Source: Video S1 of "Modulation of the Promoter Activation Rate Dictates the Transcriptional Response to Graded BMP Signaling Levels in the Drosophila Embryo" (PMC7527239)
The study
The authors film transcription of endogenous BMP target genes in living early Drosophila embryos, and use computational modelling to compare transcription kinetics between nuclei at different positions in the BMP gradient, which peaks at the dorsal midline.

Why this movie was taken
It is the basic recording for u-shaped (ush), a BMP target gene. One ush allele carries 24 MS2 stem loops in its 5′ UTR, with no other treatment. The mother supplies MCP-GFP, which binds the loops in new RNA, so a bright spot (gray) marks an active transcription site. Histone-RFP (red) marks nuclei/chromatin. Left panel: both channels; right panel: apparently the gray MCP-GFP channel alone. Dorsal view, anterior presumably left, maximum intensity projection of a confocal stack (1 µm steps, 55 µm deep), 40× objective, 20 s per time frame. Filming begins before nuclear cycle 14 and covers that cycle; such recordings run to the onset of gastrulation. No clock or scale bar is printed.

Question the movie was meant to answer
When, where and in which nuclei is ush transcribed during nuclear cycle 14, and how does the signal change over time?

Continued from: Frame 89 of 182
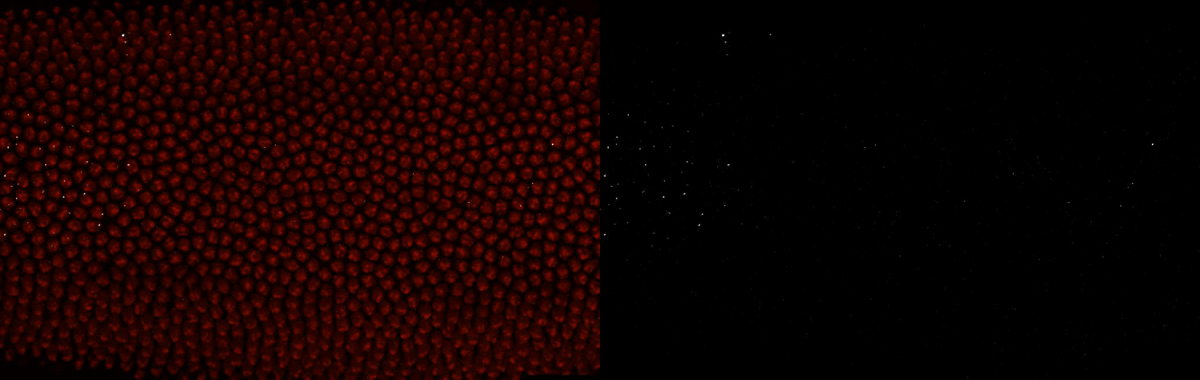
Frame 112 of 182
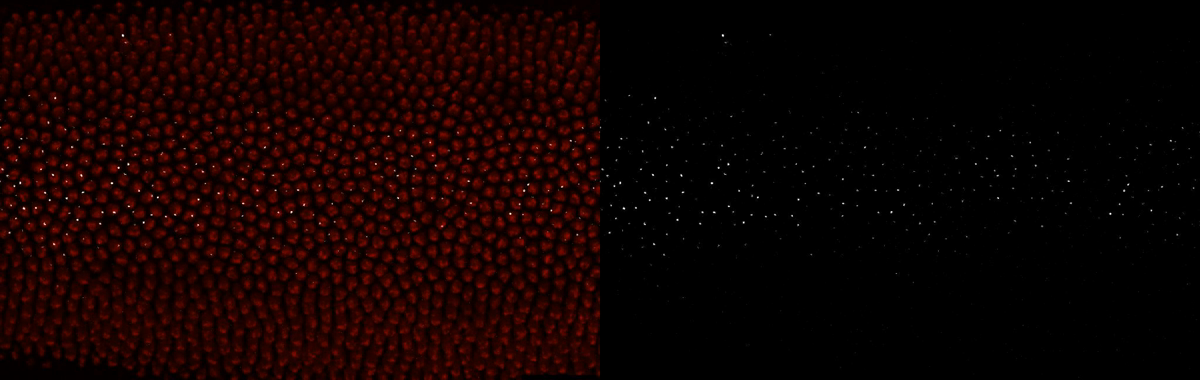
The dorsal nuclei have joined into a continuous band of ush transcription along the crest, about 34 minutes after central anaphase. Activity first strengthens near the presumed anterior, then posterior and central nuclei fill in over the next few minutes. The axial gap therefore mainly reflected later onset, not an inability to respond, although anterior spots remain denser and often brighter.

The band also widens to roughly seven to ten nuclei. In its central part, nuclei near the axis tend to light up first, and weaker spots then appear toward both edges. This could mean pMad crosses the ush activation threshold at the peak first and later on the flanks, but in other embryos the BMP signal narrows as it intensifies, so dorsolateral nuclei lose it rather than gain it [PMC11381920]. Slower promoter activation at lower pMad is therefore at least as likely. Edge spots may be dim because activation is recent or because fewer polymerases load.

Several nuclei keep a spot for minutes, so ush output is sustained there, even if individual bursts are not resolved. Lateral nuclei stay largely silent although they belong to the same cycle, which further supports positional control.

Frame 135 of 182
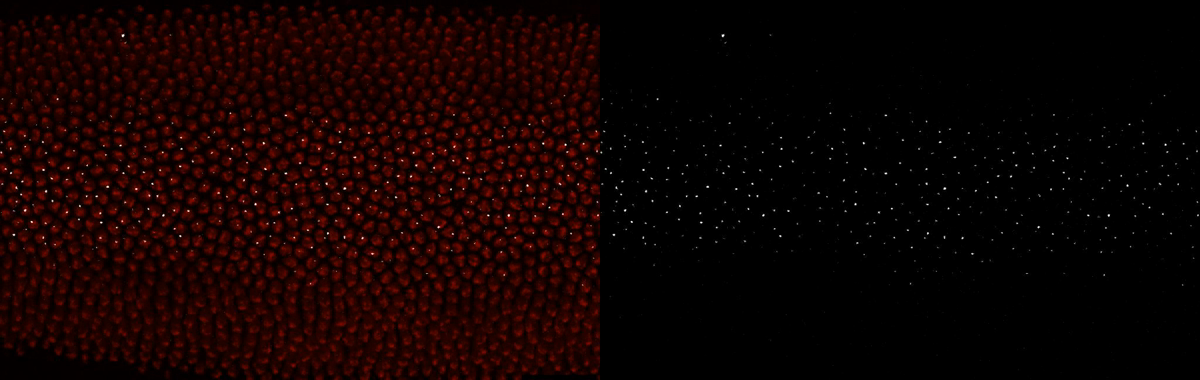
The dorsal nuclei are now transcribing ush across nearly the whole band along the crest, about 42 minutes after central anaphase, close to their greatest total output. Over nearly eight minutes, the number of MCP-GFP spots rises by about a third, while the band's outer limit shifts by only about one nuclear row in places. Recruitment is proportionally strongest on the flanks, where spots increase by about half, against about a quarter nearer the axis. Nuclei are thus filling an existing domain from the middle outward, as expected if those with less pMad switch on after longer promoter delays.

Central and posterior spots become almost as strong as anterior ones, so the early axial lead now looks largely like a difference in timing. Spots at the flanks remain weaker, although those nuclei have had longer to load polymerase, so recent onset is a less complete explanation. Lower pMad probably keeps their promoters active for less of the time, as published modelling of this system suggests.

More lateral nuclei remain without clear spots, but oblique viewing and dimmer signal there could hide very weak activity.

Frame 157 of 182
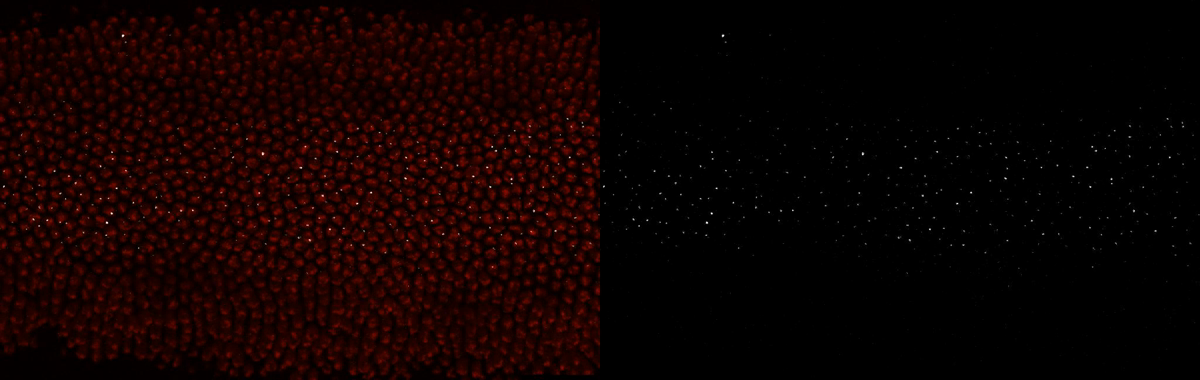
The dorsal nuclei have passed peak ush output and are now, about 50 minutes after central anaphase, transcribing more weakly. Over just over seven minutes the summed MCP-GFP spot signal falls by over 40%. Most of the band stays occupied, but its spots dim by about a third, and some drop close to background while neighbours remain bright. The outermost rows lose about half their spots, yet ush is mainly being turned down within its domain. Fewer polymerases are probably loading per nucleus, through shorter or rarer bursts; falling pMad or another regulator could cause this. Histone-RFP dims by roughly 10–17% in the same nuclei, so greater depth or bleaching probably contributes, but too little to account for the whole fall.

The dorsal layer is also contracting toward its centre. Nuclei from both ends and both lateral sides move inward by more than one diameter, gathering speed in the last minutes, and pack about 10% closer, with smaller, tilted outlines. Nuclei settling deeper as they lengthen, or the dorsal tissue being crowded, could both do this. A dark gap also grows among lateral nuclei near the presumed anterior. It could be an early cephalic furrow at the approach to gastrulation, but membranes are unlabelled.

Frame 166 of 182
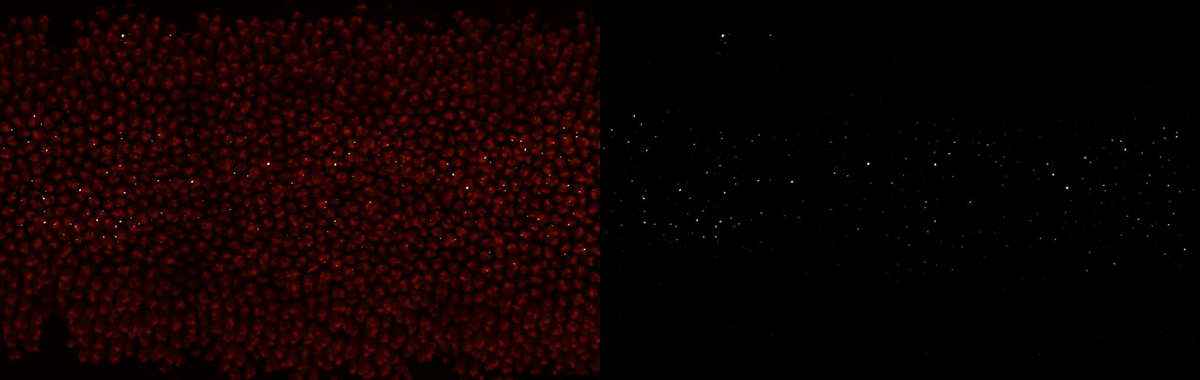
The dorsal nuclei continue to lose ush signal, about 53 minutes after central anaphase, but the fall is slowing: the summed spot signal drops by about another third in three minutes, most of it in the first two. Many MCP-GFP spots along the axis and across the middle of the band fade to near background, while anterior and posterior clusters and rows between axis and edge hold on better; the outermost rows also stay depleted. So this is not simply retreat from the low-BMP edges. A few nuclei stay as bright as before, or brighten, beside silent neighbours. This makes bleaching or greater depth a weaker explanation and favours nucleus-by-nucleus loss of initiation, though the cause remains unseen. Because the loops lie at the 5′ end, a spot lasts until engaged polymerases finish, so promoters probably quieted minutes before their spots vanished.

The lateral gap deepens near the presumed anterior, and a matching notch opens at the opposite margin. This paired placement strengthens the cephalic furrow reading. Both ends still close in by more than half a diameter, and the nuclei of the crest and one flank shift toward the other flank by half to more than one diameter, so the layer is rolling slightly as well as deforming as gastrulation begins.

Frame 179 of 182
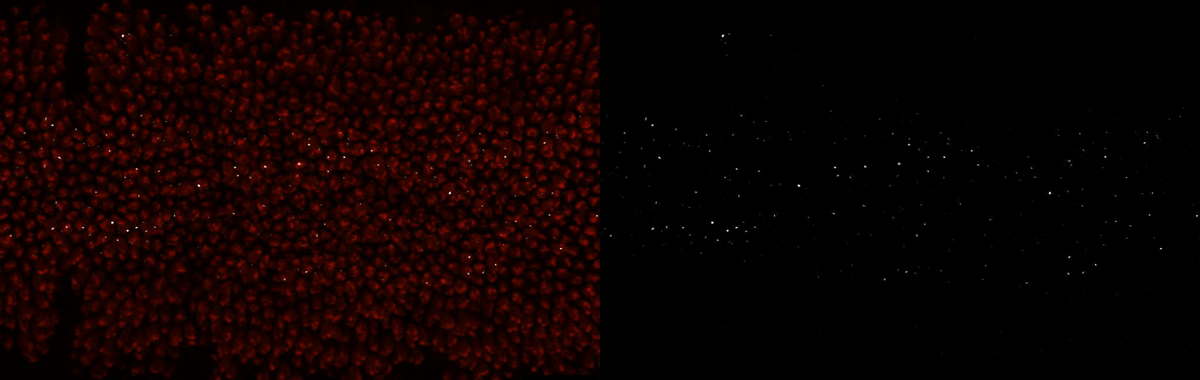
Gastrulation is now clearly deforming the dorsal tissue, while ush transcription stops falling and turns patchy at about a third of its peak. About 57 minutes after central anaphase, paired clefts near the presumed anterior are deep and reach in from both lateral margins, which strengthens the cephalic furrow reading and the anterior assignment. A second, shallower pair of notches lies farther back, perhaps an early dorsal fold. Posterior nuclei move anteriorly by about two diameters over four minutes, more than half of it in the last 80 s, when nuclei on both lateral sides also begin to move outward. In other embryos, the posterior tissue moves anteriorly as the midgut invaginates and the germband extends; that is probably starting here.

Many nuclei inside the band keep only faint or no MCP-GFP spots, but some mid-band nuclei brighten again, so part of the earlier fading was probably gaps between bursts. Along the outer margin of one posterior flank, new or stronger spots appear over the last few minutes, some brighter than central ones, so flank nuclei are not always weak. Late flank activity could reflect delayed promoter activation or changing BMP input.

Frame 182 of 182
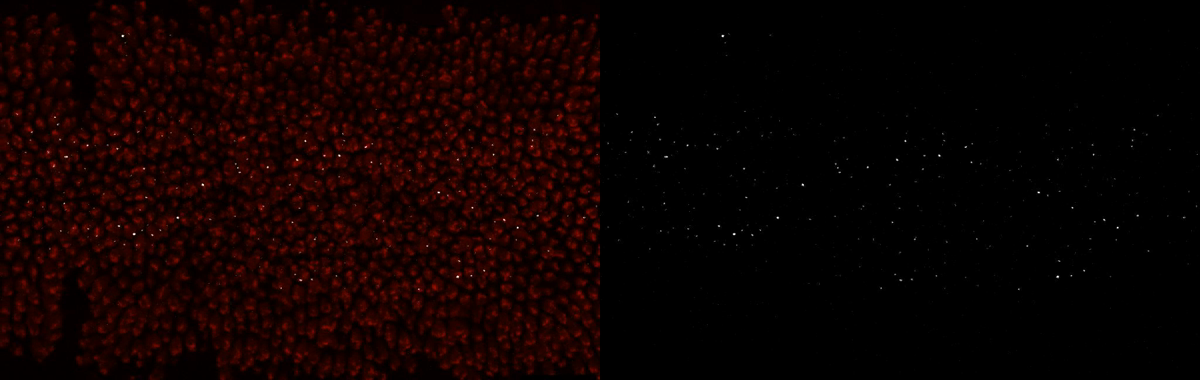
The dorsal tissue is being compressed along its axis and drawn outward at its sides as gastrulation proceeds, while ush transcription continues in a patchy band. In 60 s, posterior nuclei carry their MCP-GFP spots anteriorly by slightly more than one diameter, and nuclei near the paired clefts shift posteriorly by about half that. Germband extension and midgut invagination probably push from behind, while cephalic furrow folding probably draws tissue in. Nuclei on both lateral sides drift outward by up to nearly one diameter, perhaps pulled by ventral invagination, which is out of view.

Most bright spots persist as their nuclei move, while some fade and neighbours strengthen, with no net fall. This fits bursting nuclei. Several nuclei on one posterior flank remain active, and bright spots are now sparser along the axis than to either side of it.

Over cycle 14, then, ush starts about 22 minutes after mitosis along the presumed BMP peak, first anteriorly, fills and widens its band, peaks near 42 minutes, falls to about a third by 53 minutes and then holds unevenly. Its final shutdown is not filmed.

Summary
Dorsal nuclei turn BMP input, known from other work to reach them as pMad, into ush transcription, seen as MCP-GFP spots on nascent RNA. At the start, nuclei are in mitosis 13. Anaphase sweeps inward from the ends and margins, anterior first, and reaches the centre by about 2.5 min. Nuclei spread apart in all directions, recoil by about 6 min, and decondense into cycle 14. They stay silent while chromatin reorganises, so ending mitosis is not enough for detectable ush output. At about 25 min of movie time (22–23 min after central anaphase), ush starts near the anterior crest, then fills in posteriorly and between. By 37 min it forms a continuous band seven to ten nuclei wide. More nuclei join until about 45 min, most strongly on the flanks. Total spot signal then falls to about a third by 55 min and holds there, patchily, to 60 min. Meanwhile the dorsal layer contracts toward its centre, and from about 50 min paired clefts, probably the cephalic furrow, and later anterior movement of posterior nuclei mark gastrulation.

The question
Partly answered. Nuclei along the dorsal crest, the presumed BMP peak, transcribe ush from about 22 min into cycle 14, and lateral nuclei stay largely silent. Frames 1–66 show no persistent spots beyond a few bright particles that never move with the tissue; frame 89 shows the anterior-led onset, frame 112 the joined band, and frame 135 near-peak occupancy with weaker flanks. Frames 157–182 show a fall that slows into a plateau, with some late activity on one posterior flank. The pattern fits graded BMP control, but pMad is not shown. Burst frequency, size and duration need tracked traces and modelling, and depth may hide weak lateral spots. This is one embryo, and final shutdown is not filmed.

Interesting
1. Late ush activity favours the flanks. After the peak, nuclei on the axis and at the outer edge lose spots most, while rows between keep them, so by frame 182 the band has two ridges. The same study's recording with the hnt promoter in the ush locus ends with a weaker dip of this kind in its posterior half. Crest nuclei may repress ush or lose activator first, or lie deeper. Fairly sure of the pattern here, unsure of the cause: test with tracked nuclei across embryos, pMad staining and late BMP manipulation.
2. Onset leads at the anterior by four to five minutes over the centre. The anterior divides only about two minutes earlier, so division timing explains part of it; the posterior's lead over the centre of a minute or two is about the size of its 80 s head start. The study's recording with two tagged ush alleles also starts at the anterior. Uneven BMP or an axial co-activator is possible. Fairly sure of the anterior lead: test by aligning onset to each nucleus's anaphase, imaging pMad, and using bicoid or torso mutants.
3. Crest nuclei fade and return around mitosis (frames 9–17), perhaps as the cap bulges beyond the stack while the layer stretches and recoils. Other recordings of the study show similar elongated zones with missing or dim crest nuclei, some lasting far into cycle 14, as expected where the crest lies outside the stack. Sure of the fading, less of bulging: test with deeper stacks, side views and spindle or actin perturbation.

